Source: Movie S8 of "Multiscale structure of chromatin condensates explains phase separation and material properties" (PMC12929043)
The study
The authors build chromatin in vitro from purified human histone octamers and DNA, as arrays of 12 nucleosomes joined by DNA linkers of either 25 or 30 base pairs. Salt makes the arrays phase separate into liquid condensates. They ask how linker length relates to the structure of the arrays and the physical properties of the condensates. No cells are present in this movie.

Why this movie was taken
It belongs to the single-molecule tracking experiments. A small fraction of arrays carries the dye Atto647N, so individual arrays can be followed within a condensate of otherwise undyed arrays. Left panel: 25 bp chromatin; right panel: 30 bp chromatin. Grey-white signal is dye fluorescence; the coloured lines overlaid are taken to be tracked trajectories, with colours apparently just separating tracks. Scale bar 2 µm, drawn under the right panel; image pixels look coarser on the left, and whether the bar applies to both panels is not stated. No clock is printed, and the frame interval and playback speed are not known here.

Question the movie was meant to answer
How do individual nucleosome arrays move within condensates of each linker length?

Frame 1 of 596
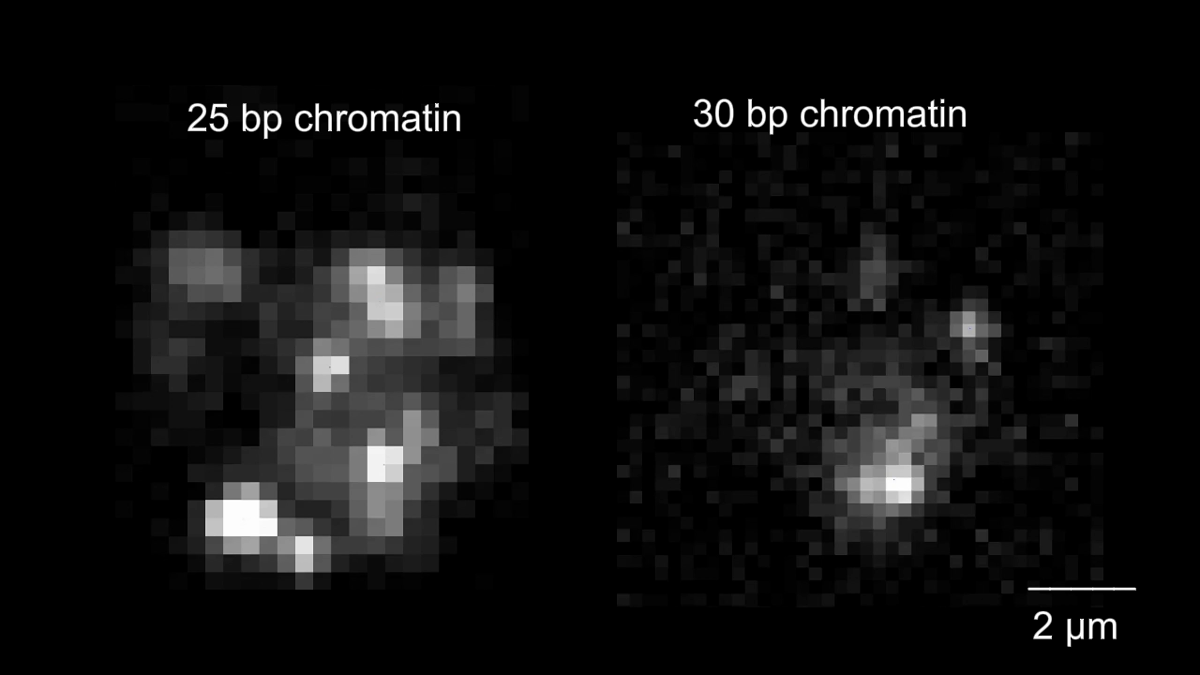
Two chromatin liquids are being sampled through a few labelled molecules. Each array is a DNA chain wrapped around twelve histone octamers. From other work, salt screens repulsion between the DNA backbones, so positively charged histone tails, H4 above all, can bridge DNA within and between arrays (PMC12661029), and nucleosome faces can stack. Many weak, reversible contacts hold a condensate together while letting arrays exchange partners. Five extra base pairs of linker, about half a helical turn, rotate each nucleosome relative to the next. In simulations of such arrays, 30 bp linkers let faces stack within one array, whereas 25 bp linkers leave them free to stack with neighbours; in FRAP experiments chromatin with linkers at the longer end of this range recovers about three- to fivefold faster (PMC12238351). Tracking asks whether single arrays show the same difference.

At this moment Atto647N-labelled arrays are scattered among unseen, undyed ones. The 25 bp condensate shows about half a dozen separate spots of unequal brightness; the 30 bp condensate shows one bright spot in a diffuse patch and two fainter ones. An array is far smaller than these optically blurred spots, so their width says nothing about its folding. Bright or elongated spots may be overlapping arrays or movement during the exposure, and the haze is probably labelled arrays out of focus. Without trajectories yet, mobility is unknown.

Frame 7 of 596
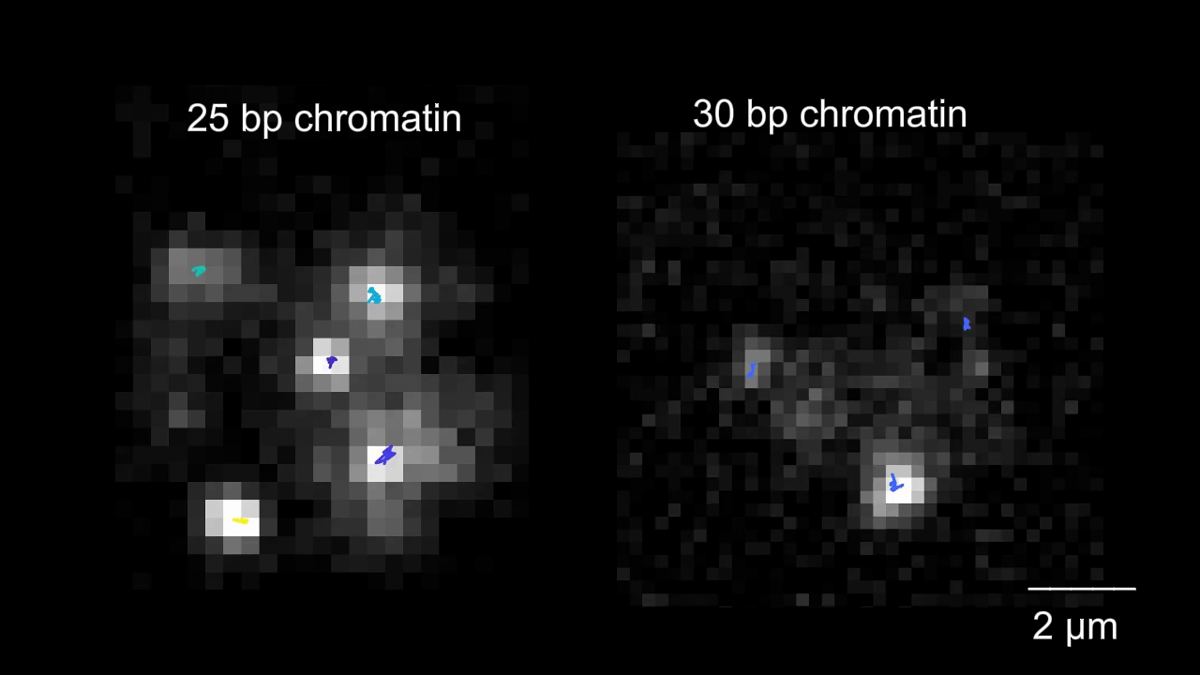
Individual arrays in both condensates are jostling locally without travelling far. The first trajectories, five in 25 bp chromatin and three in 30 bp chromatin, turn back on themselves and stay within their own blurred spots, about 0.3 µm across for the widest 30 bp track. Probably each array makes many weak contacts, so when one breaks the others still hold it; thermal motion then shakes the array, and it moves on only as neighbours rearrange. So few steps cannot separate trapping from slow diffusion in a viscous liquid, and localization error contributes much of the jitter.

Some labelled arrays drop out. In 25 bp chromatin, the spot beside the brightest one vanishes abruptly, suggesting bleaching, blinking or loss of focus. In 30 bp chromatin, the uppermost spot disappears, while another appears, fades and returns at nearly the same place, favouring blinking or movement in depth. Both condensates advance by nearly one new image per movie frame, with one repeat each so far, so steps can be compared image for image; the real interval behind an image is not given, and linker lengths cannot yet be ranked.

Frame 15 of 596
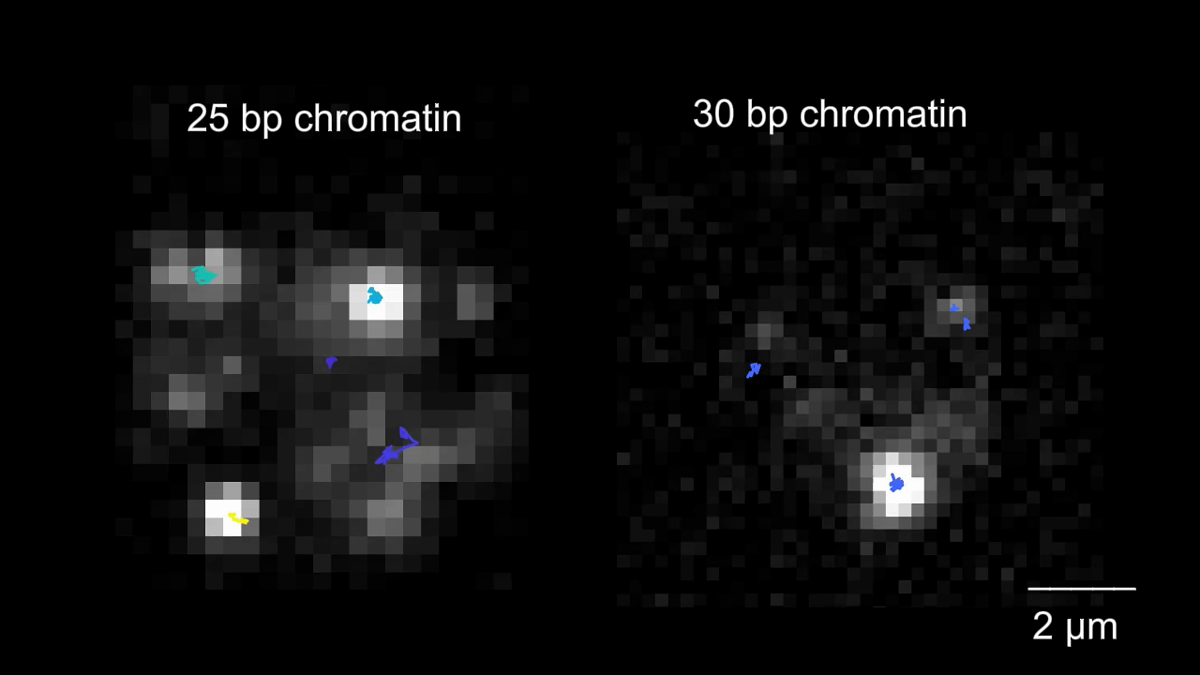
Arrays that stay visible remain held near where they started, in both chromatins. The bright 30 bp array and the bright upper 25 bp array add steps that fold back into compact clusters, about 0.3 µm across at 30 bp. The 25 bp cluster looks similar, but blurred spots span the same number of camera pixels in both condensates while the 25 bp pixels are drawn about 1.4 times larger, so 25 bp distances read off the bar are probably about 1.4-fold too long and this cluster is nearer 0.2 µm. Clusters this small are close to the uncertainty of locating a spot, so rattling among contacts, slow viscous diffusion and near-immobility look alike over so few steps.

The one long excursion, in lower 25 bp chromatin, is doubtful as real motion. Its bright spot disappears just as the trajectory leaps roughly 0.6 µm into neighbouring haze, then turns and stops. Probably the array bleached, blinked or left focus and tracking linked to another emitter; sudden release is possible but less likely. The central 25 bp array also goes dark and its track ends.

In 30 bp chromatin, signal returns beside the upper-right track, where a new track starts, and another spot appears about 0.8 µm from the lost left one. Whether these are the same arrays having moved or different ones is unresolved, so linker lengths still cannot be ranked.

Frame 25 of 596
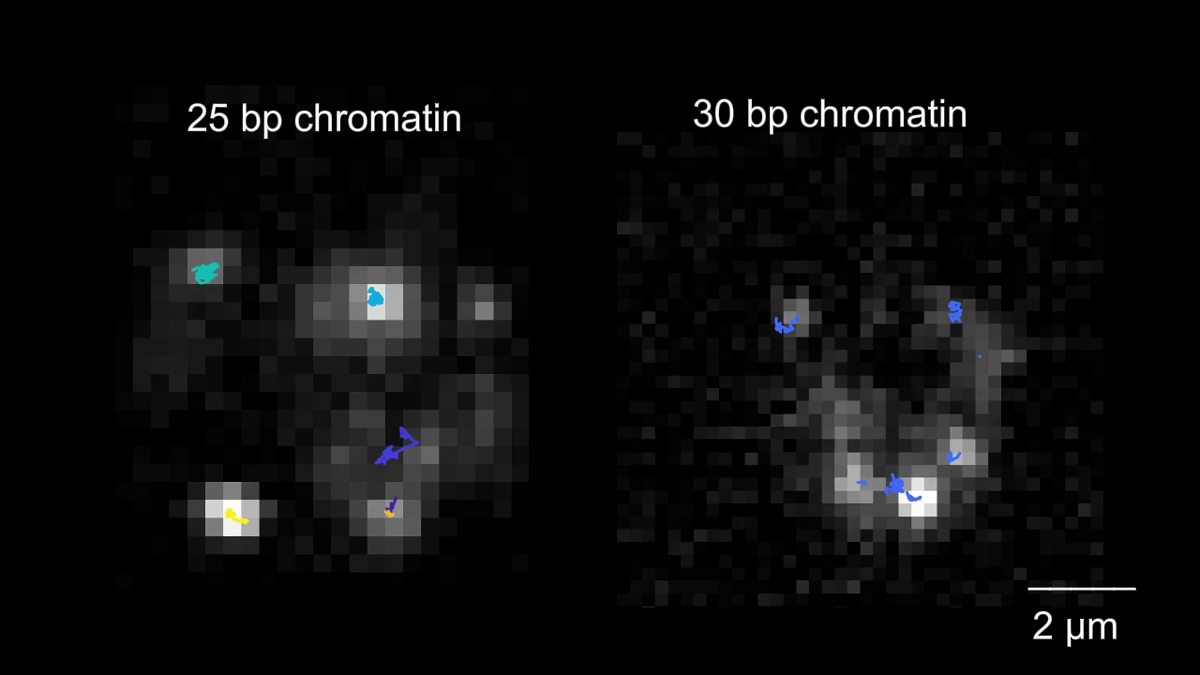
Arrays in the 30 bp condensate begin to exchange positions within the liquid. The brightest signal, so far one compact spot, broadens, resolves into two peaks roughly 0.8 µm apart, then reaches about 1.3 µm while the left peak dims. Probably two or more labelled arrays had overlapped within one blurred spot and diffused apart as their contacts released. One array bleaching as others come into focus is less likely, given the continuous separation. My earlier reading of that compact track as a single held array therefore looks wrong: it may have followed an unresolved group, hiding its motion. The upper-left 30 bp array also wanders about 0.5 µm, while its upper-right neighbour stays local.

In 25 bp chromatin, the three brightest arrays remain near their starting places, and a newly tracked lower one takes only short steps. This suggests stronger restraint by the 25 bp network, but few molecules and possibly unequal sampling make that ranking provisional.

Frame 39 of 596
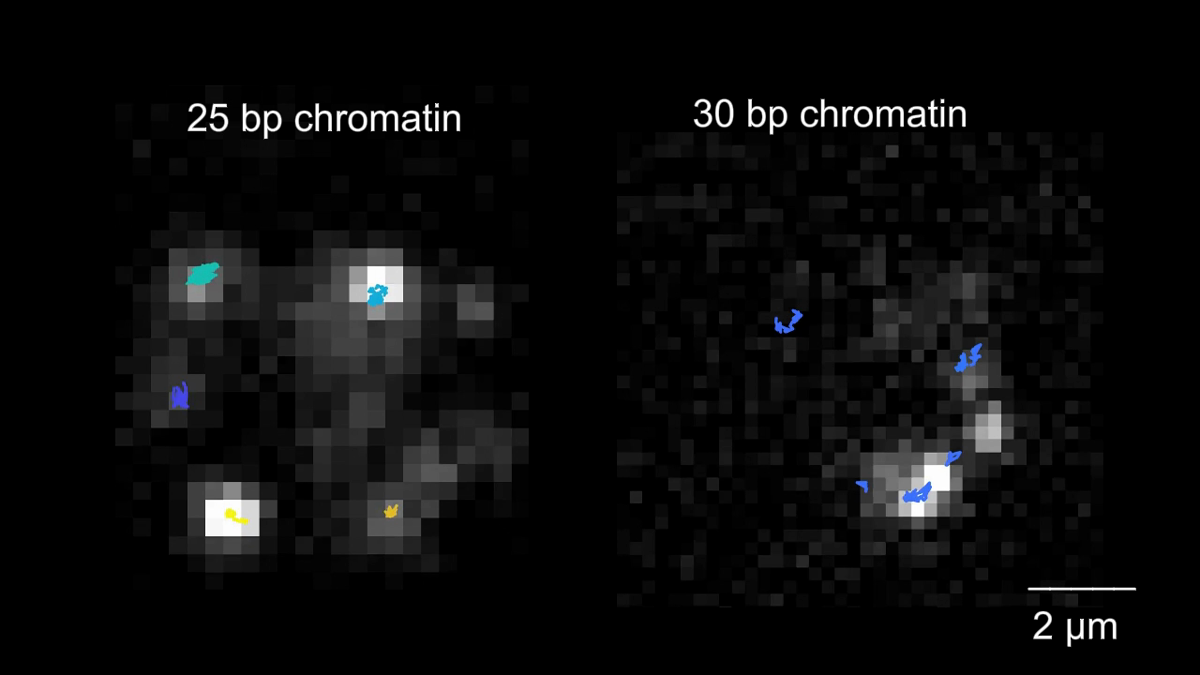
Arrays in 30 bp chromatin keep changing neighbours. The two lower peaks, about 1.3 µm apart, draw to roughly 0.8 µm and then merge, and the bright signal later elongates. This back-and-forth fits random thermal diffusion as contacts break and re-form, not directed separation, although fading of the left array may contribute. A right-hand array brightens, probably by coming into focus, wanders about 0.5 µm and fades. A spot then appears roughly 1.2 µm away, unlinked: either a fast move or a different array.

In 25 bp chromatin, the upper arrays only thicken their clusters, the upper-left one reaching about 0.6 µm. A newly tracked left array also stays local. The lower-left spot stays put, but its track gains no visible steps.

Completed track extents therefore overlap between linker lengths, weakening my ranking. Evidence for freer 30 bp motion rests mainly on peaks that tracking joins poorly; fast arrays probably yield broken, short tracks, and the shifting, untracked 25 bp haze could hide mobile arrays too.

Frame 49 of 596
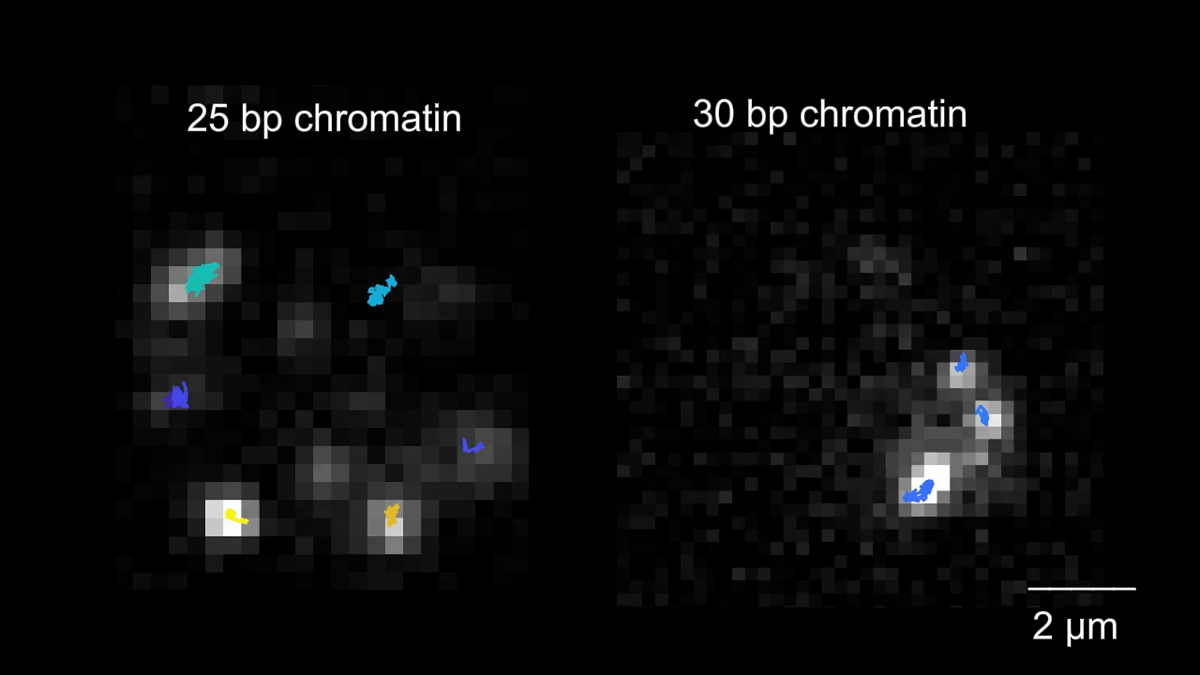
Arrays in both condensates mostly rattle locally, but one 25 bp array shows how slow relocation may happen. The upper central array steps out of its compact cluster and begins a second knot about 0.3 µm away before going dark while still bright. Probably enough contacts released together for it, or its neighbourhood, to shift and be recaptured; the abrupt loss suggests bleaching or blinking. The upper-left array drifts toward the lower left, widening its track to roughly 0.8 µm, whereas the brightest 25 bp array scarcely moves. That unevenness could reflect local differences in crosslinking or an aggregate. The left array goes dark and returns in place.

In 30 bp chromatin, the two right-hand signals become visible simultaneously, about 0.8 µm apart, and each gains a short track. This favours different arrays over the fast move I considered earlier. The lower signal's track spreads over roughly 0.7 µm but may follow several arrays. Free 30 bp motion therefore has less support, and the ranking stays open.

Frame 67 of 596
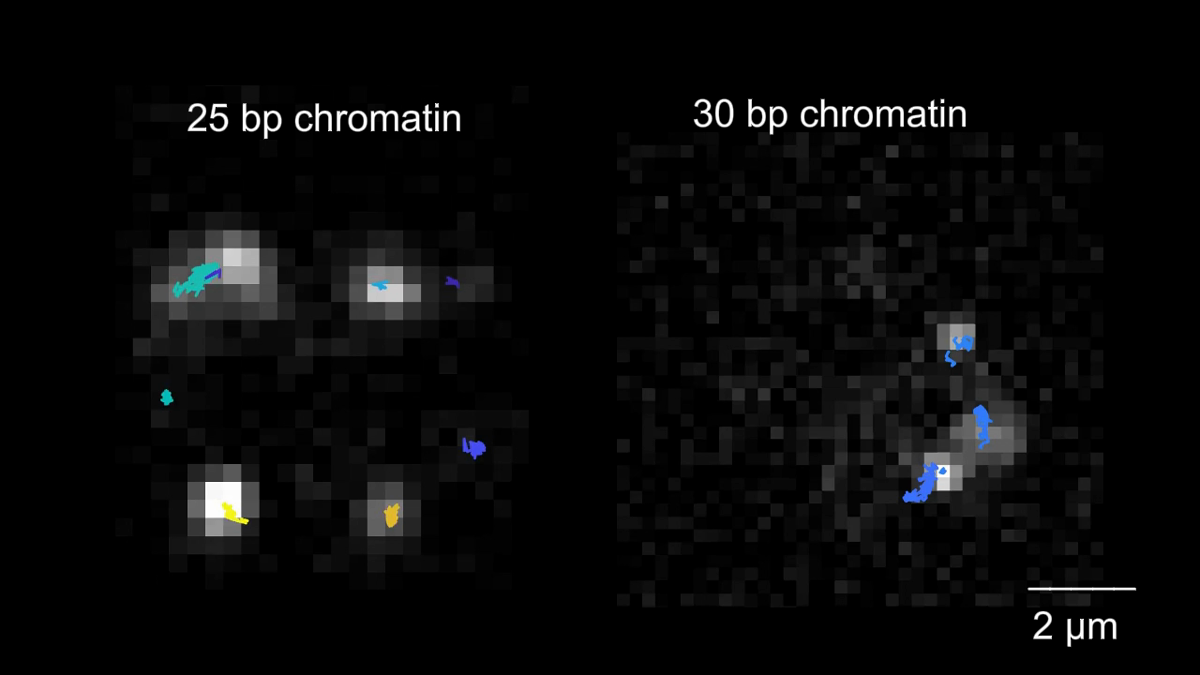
Arrays in 25 bp chromatin keep reappearing at the same sites, which suggests their surroundings barely rearrange. The upper central array, dark for most of the interval, returns within about 0.2 µm of its old cluster, most simply after a blink or a trip out of focus. If it is the same array, its step to a second knot was not lasting relocation, as I proposed. The left array likewise resumes in place before going dark. The upper-left signal now shows two peaks about 1 µm apart that trade brightness, so its widened track probably mixed two arrays rather than following one drifting.

In 30 bp chromatin, neighbours reshuffle more. Upper signals appear as a pair and separate from about 0.7 to 1 µm before one vanishes; a second pair appears below, then its left member disappears. The middle track lengthens to about 0.7 µm. Probably contacts release more readily here, but blinking, depth movement and unknown sampling keep the ranking provisional.

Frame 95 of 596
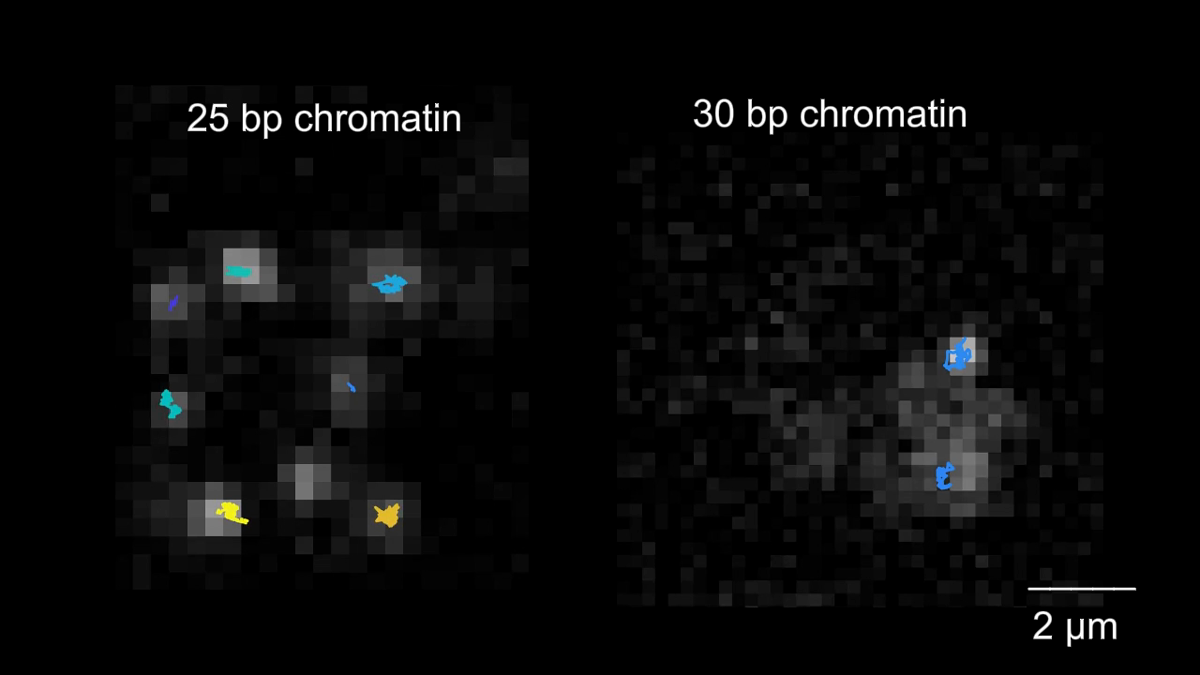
Arrays in 25 bp chromatin keep their places while loosening slightly. The upper-left signal resolves into two separately tracked spots about 1.4 µm apart on the bar, supporting two arrays rather than one drifting. The upper central and left arrays each spread their tracks to about 0.6 µm, the left one shifting to an adjacent patch and lingering there, as if some contacts released and others recaptured it. The brightest spot dips only in the last two images, without relocating, so one of several dyes may simply have blinked; this is too brief to call bleaching. Between the lower arrays, a spot appears, vanishes and returns at nearly the same site, suggesting blinking or movement in depth.

In 30 bp chromatin, the upper signal jumps between sites up to about 0.8 µm apart, then settles. The middle spot vanishes within a few images, and only later does haze spread over the same region, so it was not seen to dissolve into it. Late on, an isolated spot far outside the labelled region shows in two successive images roughly 2 µm apart, probably unbound molecules in the surrounding solution. Probably contacts let go more readily at 30 bp, and some labelled arrays move too fast or too deep to form spots. Tracks also favour slow, in-focus arrays, so freer 30 bp motion remains provisional.

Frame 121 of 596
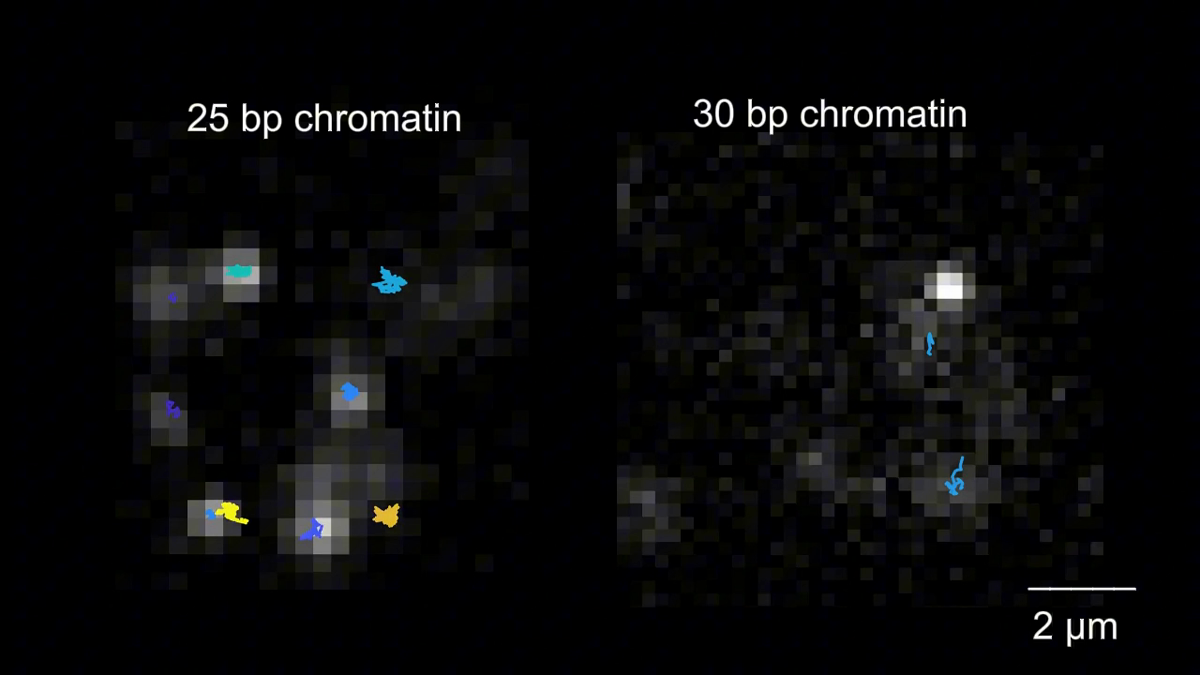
Arrays in 25 bp chromatin still occupy long-lived sites, though labelled arrays keep leaving view. The left and upper-left arrays each start a new track where the old one lay, suggesting the same held array after a break in linking. The lower-left signal brightens, then dims with its peak about 0.4 µm to the left: probably two labelled arrays overlapped and one bleached or left focus. The central array only thickens its cluster. Between the lower arrays, signal vanishes and reappears roughly 1.1 µm away, so either this array moved or another came into view.

The upper central and lower-right 25 bp arrays go dark while their tracks remain. I must qualify my remark on erasure: tracks outlast their emitters, so a persistent track does not prove persistent holding.

In 30 bp chromatin, the upper spot fades, signal gathers about 0.8 µm to its left, then a bright untracked spot appears over 1 µm above. The lower track spreads to 0.7 µm. Quicker contact release remains plausible, but array identities are uncertain.

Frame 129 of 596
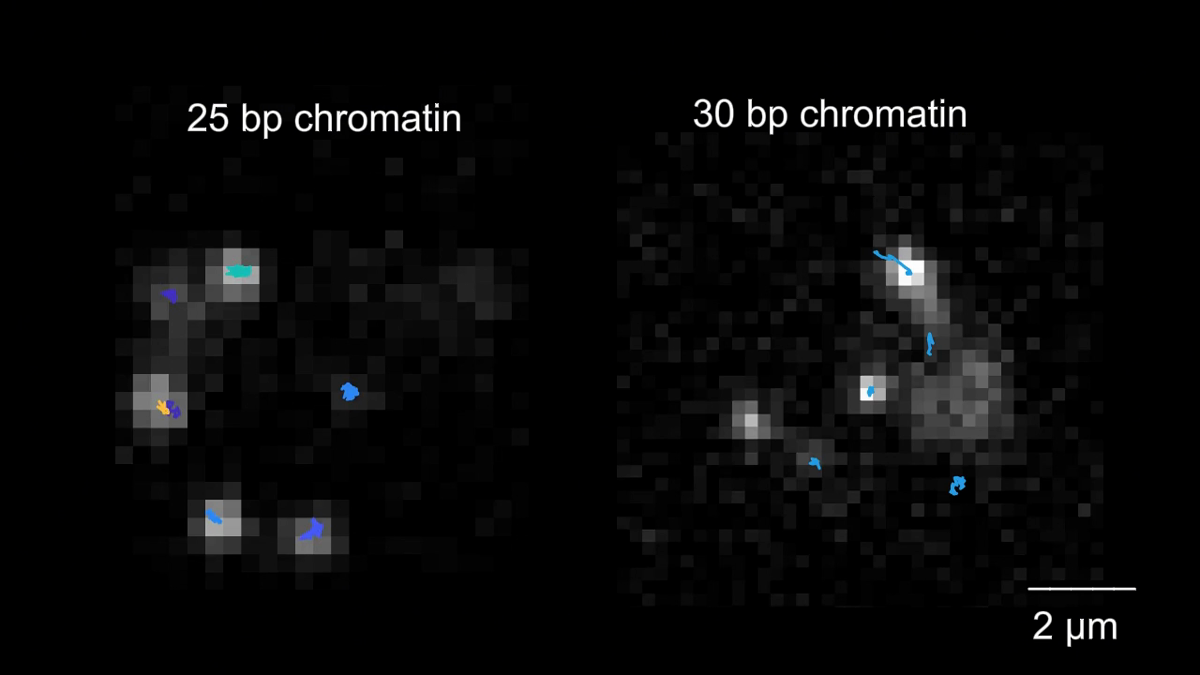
An array in 30 bp chromatin now visibly travels through the liquid. The bright upper signal shifts about 1.2 µm up and left, dimming midway, then reverses; once tracked, it moves about 0.7 µm back. The gradual path and reversal fit thermal diffusion as contacts break and re-form, although the outward leg was untracked and could involve two arrays. This is firmer support for mobile 30 bp arrays than the broken appearances I relied on before.

Mobility is uneven, though: a newly tracked middle array brightens, probably by entering focus, yet stays within about 0.2 µm. The lower track is replaced by a compact one before its signal disappears, while haze beside it gathers into a broad patch, probably arrays out of focus.

In 25 bp chromatin, the lower central and left arrays fade and return in place, and the upper-left pair barely shifts. Such site memory suggests longer-lasting restraint, but the central array goes dark and sampling rates remain unknown.

